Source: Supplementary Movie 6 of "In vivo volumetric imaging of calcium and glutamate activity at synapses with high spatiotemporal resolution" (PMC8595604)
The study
The authors scan an axially stretched (Bessel) laser focus, so each 2D frame projects a whole volume, and test adaptive optics (AO), which reshapes the laser wavefront to counter distortion by the sample.

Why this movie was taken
It compares imaging without and with AO during visual stimulation. A neuron in the primary visual cortex (V1) of an awake, head-fixed mouse expresses the membrane-tethered glutamate sensor iGluSnFR-A184S (brighter when glutamate rises). Left: No AO; right: AO, same field and laser power. The microscope's own distortion is corrected in both. Volume 128 × 128 × 60 µm, 120-180 µm below the brain surface, described as containing basal dendritic spines. Green to yellow to white appears to show intensity. The mouse saw full-field gratings drifting in 12 directions; the movie averages 20 trials per stimulus. The striped corner icon appears to mark the grating; the plain coloured square is unexplained, possibly the blank screen. About 1.6 volumes per s when recorded; no clock. Scale bar 10 µm.

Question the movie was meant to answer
What structures and glutamate signal changes can be seen during the stimuli without and with AO, and do the two panels differ?

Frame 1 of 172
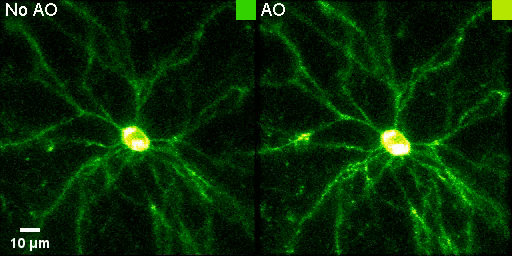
A single V1 neuron is gathering excitatory input through dendrites that radiate from its soma in nearly every direction; at this depth it is probably a layer 2/3 pyramidal cell. Axons from other neurons release glutamate mostly onto the small spines along these branches. There, glutamate opens receptors and is cleared within milliseconds, largely by astrocyte transporters. iGluSnFR-A184S sits on this neuron's membrane and brightens when it binds glutamate, so it reports glutamate reaching the cell, not the cell's own spikes. Some may spill over from axons that do not contact it. Drifting gratings should drive differently tuned axons, so different sites may brighten for different directions.

No grating is shown yet, and the plain square probably marks a blank screen, so I read this as baseline. Dim signal along all the dendrites mostly reflects how much sensor the membrane carries, plus ambient glutamate and spontaneous release. The soma is brightest, probably because it holds much sensor, some perhaps still inside the cell. Branches that cross may lie at different depths, since the volume is projected.

With AO, dendrites look brighter and crisper, with grainy spots that could be spines. One patch on a dendrite, about 47 µm from the soma, is far brighter with AO. Without AO that stretch is dim and a smaller bright spot lies several micrometres away, so the two recordings may sample slightly different tissue there; one frame cannot exclude glutamate release.

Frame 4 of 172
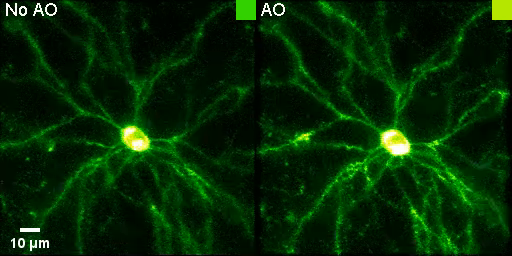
The neuron's glutamate input stays at baseline: the plain square is still up, and the averaged dendrite signal is flat to within about 2% in both panels. Spontaneous release probably continues, but it falls at different times on each trial, so averaging 20 trials would largely flatten it. The steady signal therefore mostly shows how sensor is distributed on the membrane, plus any tonic glutamate. The smoother look of this frame is probably video compression, so the fading grain is not spines falling silent.

The very bright AO patch about 47 µm from the soma persists through these first volumes, which span at most about two seconds. A184S releases glutamate slowly, but a single brief release should have decayed by now. A lasting feature, such as locally dense sensor, fits better, though sustained release or a difference between recordings remains possible.

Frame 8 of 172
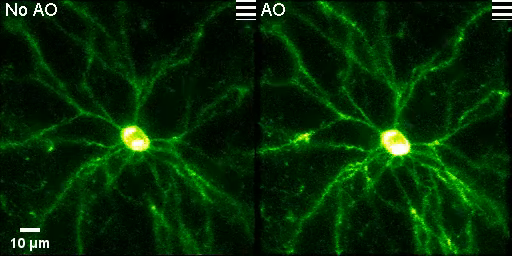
Axons driven by the new grating release a burst of glutamate along much of this neuron's dendritic tree: horizontal stripes have replaced the blank, and the dendrites brighten at once in both panels. With AO, their displayed signal rises about 14% in the first grating frames; without AO it rises about 8%. By the current frame most of the rise has gone, leaving about 6% and 2%.

The rise is uneven. With AO, a spot about 58 µm below the soma brightens by around 60%, one about 35 µm out by nearly 30%, and the lower-right branches by 20 to 30%. The 35 µm spot also rises without AO, by nearly 20%. Because the two recordings are separate, the shared timing favours a response to the stimulus. Stimulus light leaking into the detector should lift the whole field equally, yet bright dendrites gain far more than the gaps.

Many axons probably fire together at onset, so their glutamate survives the 20-trial average. The very bright AO patch rises by only a few percent, as membrane with a large unresponsive resting signal would. The soma's edge brightens slightly, while its centre is near the display ceiling.

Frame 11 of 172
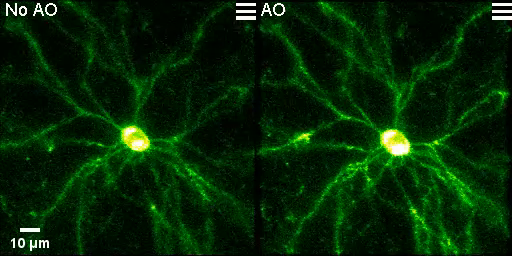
The same grating keeps drifting, but the neuron's onset burst of glutamate has ended: the dendrites are back near baseline in both panels. With AO, the remaining rise falls from about 6% at frame 8 to none by frame 10; without AO it falls from about 2% to none. The spot about 58 µm below the soma fades as well, from its peak in the first grating frames to within about 10% of baseline, and the 35 µm spot is also back at its resting level.

This fading probably reflects axons that fire most strongly at onset, then adapt or release less as their synapses depress. Input that follows each drifting bar could continue at different times in different trials and be flattened by averaging. In brain slices iGluSnFR signals usually decay over roughly 20 to 100 ms or somewhat longer (PMC7255799); A184S is slower, but a rise lasting over a second still probably needs repeated release. Sampling about every 0.6 s cannot resolve individual events.

The main branches keep their layout. The very bright AO patch holds steady, still favouring dense sensor there.

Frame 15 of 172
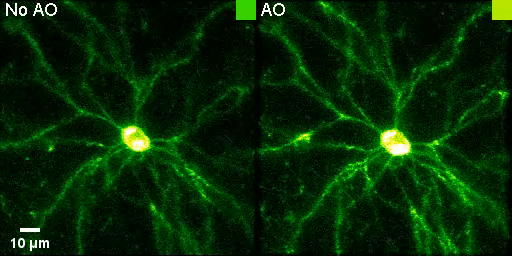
The grating has just ended, and the neuron shows no sign yet of losing glutamate input below its resting level. The onset burst had already subsided, so for most of the grating the average dendrite signal sat close to its pre-stimulus value. In this first blank frame the dendrites are instead slightly brighter in both panels, by roughly 3% over the frame before. That may be a small response to the stripes disappearing, since some visual axons fire when a pattern goes off, but one frame this close to flicker is weak evidence.

The 35 and 58 µm spots do not share this rise; the 35 µm spot dips a little, within its usual flicker. Both remain visible at their pre-stimulus level, so much of their signal is probably resting sensor. The very bright AO patch also stays steady.

The blank square is shaded differently in the two panels; if it shares the intensity scale, display scaling may differ, so I would compare timing and detail before absolute brightness.

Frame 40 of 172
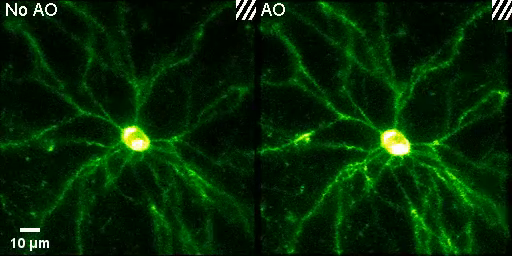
The neuron receives a fresh burst of glutamate as each of two oblique gratings begins, at frames 20 and 34, with a quiet blank between them. With AO, dendrites across the tree rise about 12% and then 9%, and fall back within a few volumes while the stripes are still up. Without AO, the same onsets give only about 3% and 5%. The burst at stimulus onset therefore repeats for new orientations, and much of it is probably shared by inputs with broad or mixed tuning.

Sites differ in size of response. With AO, the spot about 58 µm below the soma rises by 25 to 40%, and the 35 µm spot by about 10%. A stretch about 45 µm below the soma gains roughly 50% at both onsets and stays somewhat raised after the second. That could be input preferring these orientations, but No AO shows only about 12% there, near its flicker.

The very bright AO patch changes by only a few percent, as dense resting sensor would. Dendrites keep the same layout. Trials were shown in pseudorandom order and then averaged, so the frame order need not be real time and cannot rule out bleaching.

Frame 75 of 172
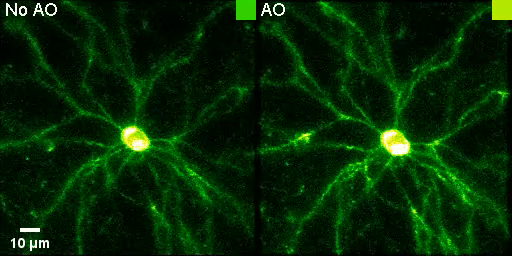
The neuron receives two more brief bursts of glutamate, one as a vertical grating begins at frame 49 and one at frame 63 as an oblique grating begins, leaning the opposite way from the one at frame 40. It is back near baseline now that the blank has returned. With AO, dendrites rise about 11 to 13% at each onset; at frame 63 this includes a rise of about 20% on the lower-right branches 44 µm out. Most of it fades within two to three volumes while the stripes are still up. Without AO, smaller rises of about 5 to 6% start in the same frames.

This repeats the earlier onsets: many axons release together, then adapt or their synapses depress, while transporters clear glutamate. The matching rise in a separate recording argues against a fluctuation confined to the AO data. It is broad, however, so it cannot establish orientation tuning; arousal or a small movement at onset could add to it.

The 35 µm spot rises by 15 to 20% and returns to a bright resting level, as a site with much sensor would. The dendrites otherwise match frame 40.

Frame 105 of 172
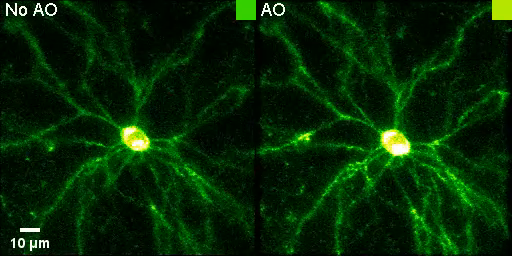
The neuron receives two further short bursts of glutamate, at frame 77 as a shallow oblique grating begins and at frame 92 as a second horizontal-stripe grating begins, and it has settled close to baseline under the current blank. With AO, dendrites rise about 10% each time and the lower-right branches, 30 to 37 µm from the soma, by 15 to 25%. The rises fade within a few volumes, while the stripes are still up. Without AO, the same dendrites rise about 4 to 7% in the same frames.

A peak at every grating onset, shared by two separate recordings, makes stimulus-locked input much more likely than chance flicker. It fits axons that fire together at onset, then adapt or depress. The second horizontal grating probably drifts opposite to the first, and it too drives the tree widely, so these inputs may be broadly tuned or mixed, which this projection cannot separate.

The 35 µm spot rises and returns to its bright resting level. The very bright patch changes by less than about 10%, and the dendrites otherwise match frame 75.

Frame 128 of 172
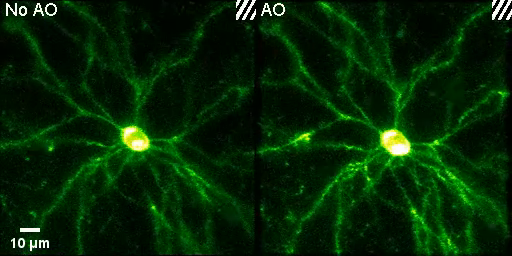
The neuron receives a burst of glutamate as a shallow oblique grating begins at frame 106, and another at frame 121 as a steep one begins; most of the second has subsided while the stripes are still up. With AO, dendrites rise about 11% and 12%; without AO, about 6% and then 6 to 9%, in the same frames. At frame 121 a small AO spot about 22 µm out on a thin branch below the soma brightens by about 40% and fades within a couple of volumes. The branch point about 20 µm to the right of the soma also rises, by about 15%.

This fits synchronous release at onset, then adaptation or synaptic depression. The stretch about 45 µm below the soma gains about 46% at frame 106 and stays above baseline for several frames, as it did with a similar lean near frame 34, but gains only about 17% at frame 121. Inputs there may prefer some directions, though No AO shows no matching preference, so I hold this loosely.

The very bright patch stays nearly constant.

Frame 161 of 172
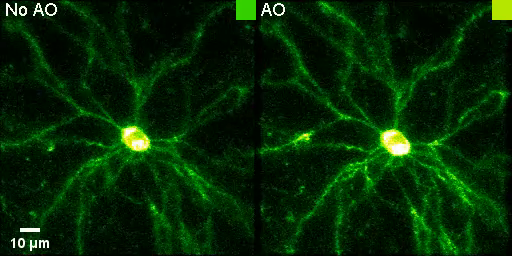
The neuron receives a short burst of glutamate as a vertical grating begins at frame 135 and another as an oblique grating begins at frame 149, and it is back near baseline now that the blank has returned. With AO, dendrites rise about 10% each time. At frame 149 the lower-right branches gain most, up to about 30% in patches 32 to 44 µm from the soma, and the spots about 35 and 58 µm below it gain roughly 10 to 25%. Most of the rise fades within a few volumes, before the stripes go. Without AO, the dendrites rise about 5% and then 6 to 8% in the same frames.

This fits axons firing together at onset, then adapting, or their synapses depressing. The stripes at 149 lean as at frame 63 and drive the same branches, but so did vertical and horizontal gratings, so a preferred orientation is not shown. Because both recordings respond together, a chance fluctuation in one of them is unlikely; arousal or slight movement locked to the stimulus remains possible.

The very bright patch changes by only a few percent, and the dendrite layout persists.

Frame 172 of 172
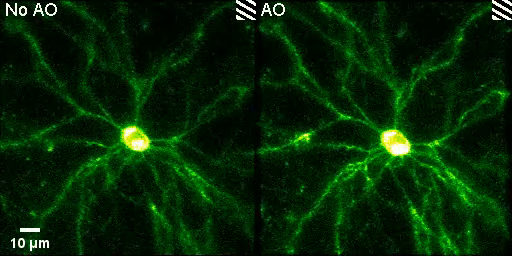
The neuron receives one more brief burst of glutamate as the last oblique grating begins at frame 164, and it has subsided although the stripes are still up. With AO, dendrites rise about 11%, the lower-right branches about 20% in patches 32 and 44 µm from the soma, and the spot about 35 µm below it about 17%; these fade within a few volumes. A tiny spot about 23 µm to the lower left, possibly a spine, brightens by up to about 45% and stays raised for several frames. Without AO, dendrites rise about 6 to 7% in the same frames, which favours real input, since the two recordings are separate.

A peak at every onset fits mixed or broadly tuned axons that release together, then adapt or depress. I would not assign tuning by eye.

The very bright patch stays nearly steady to the end, as dense resting sensor would; the soma's edge rises slightly at onset and its centre is near the display ceiling. Overall, both panels report the same onset bursts, and AO shows them larger and on finer dendritic structure, but this display cannot confirm individual synapses.

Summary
Axons release glutamate onto this V1 neuron's dendrites, mainly at spines. Transporters clear it quickly, while iGluSnFR-A184S unbinds slowly and reports input, not spikes. The soma and main dendrites keep a strong resting signal throughout, as dense sensor would.

The dendrites brighten at the start of all twelve gratings, at frames 5, 20, 34, 49, 63, 77, 92, 106, 121, 135, 149 and 164, in both panels. The file repeats about every sixth volume, so each cycle is about 12 volumes, 8 with a grating and 4 blank, or about 7.5 s. The rise is largest in the first two or three frames and is gone within about 2 to 2.5 s, while the grating continues. Axons probably release together at onset, then adapt or their synapses depress. The averaged dendrite signal also rises slightly, by about 3% with AO and 1% without, when the stripes vanish. The resting signal matches between stimuli, but trials were pseudorandom and averaged, so frame order cannot show bleaching.

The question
Both panels show the soma and radiating dendrites, and both report the same onset bursts. With AO, dendrites look brighter and carry sharper spots that may be spines. Dendrite signal rises by about 8 to 14% at each onset with AO, against 2 to 8% without, and single spots gain up to about 60% with AO. The pattern of responding sites also repeats better from grating to grating with AO. AO therefore strengthens glutamate signals that are still detectable without it. These are changes in displayed intensity, and the panels may be scaled differently. The movie cannot confirm individual synapses: depth is projected, the resting signal is large, and A184S signals in vivo correlate over about 3.6 µm, a volume holding roughly 30 synapses (PMC10250197).

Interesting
First, glutamate rises at every onset along most of the tree. The apical volume in the companion movie shows the same onset rises in both panels. A rise that scales with dendrite brightness and fades while the stripes stay argues against stimulus light, and no sideways shift is seen. Broad or mixed onset input is most likely; an arousal response or axial movement could add to it. I am confident of the timing, less so of the cause. Branches above the soma peak about one volume later than those below in both panels, probably because the scan reaches rows at different times, so this is not spread of activity. Single trials with pupil and motion tracking and a glutamate-insensitive sensor would test the cause.

Second, with AO, a stretch about 45 µm below the soma gains roughly 50% at frames 20, 34 and 106 but about 15 to 37% at other onsets, and it stays raised longer after 34 and 106. Its inputs may prefer those directions. The separate No AO recording does not show this preference, so my confidence is low; ΔF/F per trial against neighbouring sites would test it.

Third, the very bright patch about 47 µm out appears only with AO and rises by just a few percent at onsets. Without AO, that stretch is dim and a smaller spot lies about 7 µm away. It could be locally dense sensor, overlapping membrane or a slightly different sampled volume. Interleaved AO and no-AO depth stacks with a structural dye would test it.

